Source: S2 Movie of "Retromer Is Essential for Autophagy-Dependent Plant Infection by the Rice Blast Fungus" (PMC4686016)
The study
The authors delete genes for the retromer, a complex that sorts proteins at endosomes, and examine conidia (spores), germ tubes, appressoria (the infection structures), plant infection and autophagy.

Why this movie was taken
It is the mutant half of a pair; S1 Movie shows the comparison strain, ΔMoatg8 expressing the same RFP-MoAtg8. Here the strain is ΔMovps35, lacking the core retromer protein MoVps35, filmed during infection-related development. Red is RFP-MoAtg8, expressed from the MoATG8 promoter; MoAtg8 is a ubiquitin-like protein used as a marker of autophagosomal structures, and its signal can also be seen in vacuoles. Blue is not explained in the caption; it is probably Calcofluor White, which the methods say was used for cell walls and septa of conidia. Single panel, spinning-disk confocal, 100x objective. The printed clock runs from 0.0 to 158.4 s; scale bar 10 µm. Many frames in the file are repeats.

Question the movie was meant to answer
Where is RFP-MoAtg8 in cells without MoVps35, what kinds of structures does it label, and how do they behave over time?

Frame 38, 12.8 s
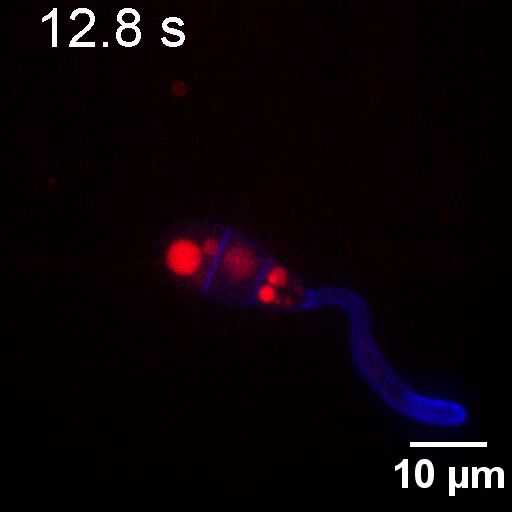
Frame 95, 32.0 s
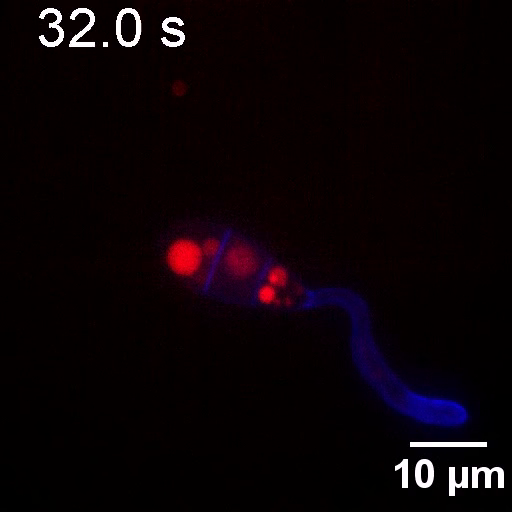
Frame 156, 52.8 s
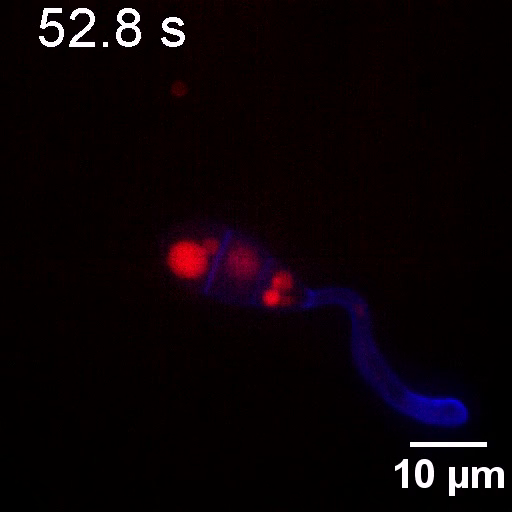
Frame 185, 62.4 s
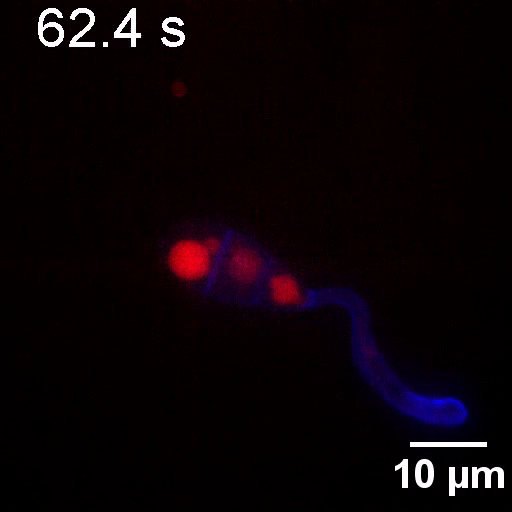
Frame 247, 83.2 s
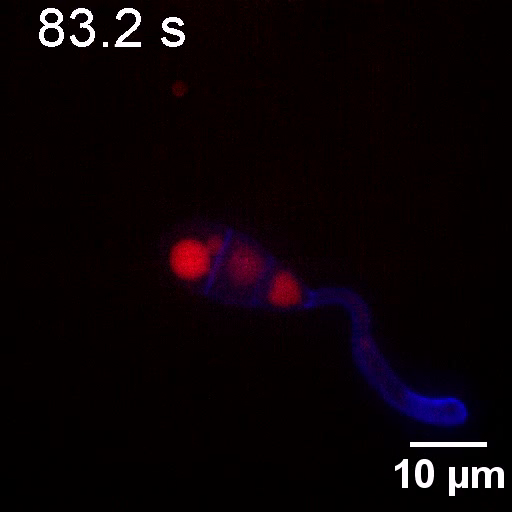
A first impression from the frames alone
The apical septum bows toward the tube in a sudden step about 85 s before the apical vacuole loses its outline, as if it were reporting a pressure drop ahead of it. Seen: after about 50 s of near stillness, the stained band of the apical septum widens on its tube side only. The apical pair shifts the same way by somewhat under 1 µm, and a small body appears at the first tube bend, all within a few seconds, while neck and tube stay in place. The band keeps widening later. Established: a septum bends toward the side with lower pressure. Inference: the apical cell and tube lose turgor relative to the middle cell well before visible rupture, so the early event could be plasma-membrane or wall leakage, with vacuole failure a late consequence. The widened band looks filled rather than like a thin curved line. It may therefore be a dome seen obliquely or out of focus, or dye in a gap between septum and protoplast. Focus drift is the main rival, because the tube tip changes appearance over a similar period.

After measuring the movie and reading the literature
Spore cross-wall bulges before the vacuole breaks
In both of the two rice blast spores that could be tested, one mutant and one comparison, the cross-wall behind the germinating cell bulged toward that cell 86 and 32 seconds before its vacuoles broke, which suggests, but does not prove, that the cell lost pressure first.

The central inference, a pressure drop, has not been tested directly: there is no z-stack, impermeant dye, osmotic shift or light-dose series. The one indirect test available, shrinkage of tube or conidium at the event, was negative.

What is seen is solid in S2 (one cell). At 51.2 s the septum behind the germinating cell broadens in a single image. Its core dims, the tube-side strip brightens and the basal-side mirror strip does not; the tube-side half-width goes from 3.8 to 8.1 px. One image later the apical bodies jump 0.67 µm the same way. Tip and tube stay still and equally sharp. The edge keeps advancing, and the apical vacuole loses its outline at 136-138 s, 86 s after the step. The first reader's observation holds.

S1, the comparison strain (one cell), shows the same order less cleanly. Red bodies jump at 81.2 and 92.4 s, the basal septum creeps with them over a still tip, 12 of 18 septum strips change most at 81-97 s, and the vacuoles break at 113.4 s. Six strips change most earlier, the septum is already wide at the start, and outlines of red bodies appear in its blue channel. So 2 of 2 testable cells show bowing first, one strongly, one moderately. Two other movies were too short and unstained.

A pressure difference is my best reading (0.75), because septa bend toward laser-ruptured cells in Z. tritici. Tilt, peeling of one septal face and a pressure rise in the middle cell are not excluded; basal septum dimming from 51 s and lack of shrinkage count against me. In S2 the second septum bulges at 137 s, perhaps as the middle cell fails too; the first cap did not relax, and S1 showed no such bulge in the frames viewed, so this is 1 of 2 and weak.

The cause is untested. Both cells failed within 160 s of imaging, and a 405-nm pulse was the wounding tool elsewhere, so light damage is plausible (0.5). Since both strains do it, one cell each, it is unlikely to be a retromer effect. Natural conidial death starts in the distal cell hours after germination, unlike here.

The passages read do not report this. Fig 5B shows an early, unbroken state, so that comparison survives, but organelle behaviour after 51 s in S2 and 81 s in S1 should not be taken as healthy dynamics.

Bending toward a failing cell is known. What remains new is its order relative to vacuole breakage in two germlings.

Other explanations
1. Focus drift, 0.05. For: the tip looks different later and the basal septum dims from 51 s. Against: tip and tube sharpness and position unchanged at the step; the basal-side mirror strip does not rise.
2. Local tilt of the conidium, 0.1. For: basal septum shifts and dims from 51 s. Against: the basal septum keeps its width until about 137 s; bodies jump along the axis. No z-stack, so not excluded.
3. Only the apical face of the septum peels away, or dye enters a gap beside a shrunken protoplast, 0.15, overlapping the main reading. For: a straight basal-side line persists beside a filled band. Against: nothing decisive; peeling would probably also need a pressure difference.
4. Higher pressure in the middle cell rather than loss in the apical cell, 0.1. For: same curvature expected; no apical shrinkage at the step; the middle cell widens slightly (70.4 to 72.2 px by 72-110 s). Against: the apical cell is the one whose vacuoles break.
5. New wall deposition, 0.02: too sudden at the step; brightening after 137 s may be extra dye binding.
6. Colour bleed or compression, 0.03 in S2 (repeat frames removed), higher in S1, where outlines of red bodies are visible in blue; so the S1 support rests more on the red jumps and basal-septum creep.

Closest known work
Nearest, opened: PMC5656841, Z. tritici; a 405-nm pulse ruptures one cell and the septum bends toward it, read as a pressure gradient. Same: bending toward the failing cell. Differs: deliberate wounding, membrane label, and no vacuole timing in the passages read.
PMC5745230 (opened): short review and video of that system, same statement.
PMC12089313 (opened): review; M. oryzae conidial death is sequential, distal cell first at about 8 h, and rupture is proposed to follow membrane destabilisation. Differs: here the apical cell fails first, within minutes of filming; no septum curvature in the passages read.
Not opened (search results only): PMC2694278, PMC5519613, septal plugging background.
Left as new: the order, septum bowing before vacuole breakage, in two blast germlings. The light-damage search returned no paper on Calcofluor-stained hyphae.

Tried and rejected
Shrinkage as a turgor test: at 52-70 s tube widths are within about 1% of before (row 380 cuts the tube obliquely, +2%) and apical widths within 2%; tube 1-2% narrower by 70-112 s and 3-5% narrower late (row 380 wider); late apical widths 2-12% smaller, confounded by the bright cap. Negative at the step.
Parametric edge fit before the step: failed, unused.
Half-width as cap height after 61 s: follows the rim, unused.
Phase correlation on the loose speck: failed.
Retromer-specific event: not supported, as the comparison cell repeats it.
S3 and S6 as negative controls: not informative.
Missing tests that cannot be run on these files: z-stack, impermeant dye, membrane marker, osmotic shift, light dose, more cells. S1 red-to-blue unmixing and a whole-text reading were not done; no tool calls remained. Two scripts stopped on errors and were rerun in corrected form.

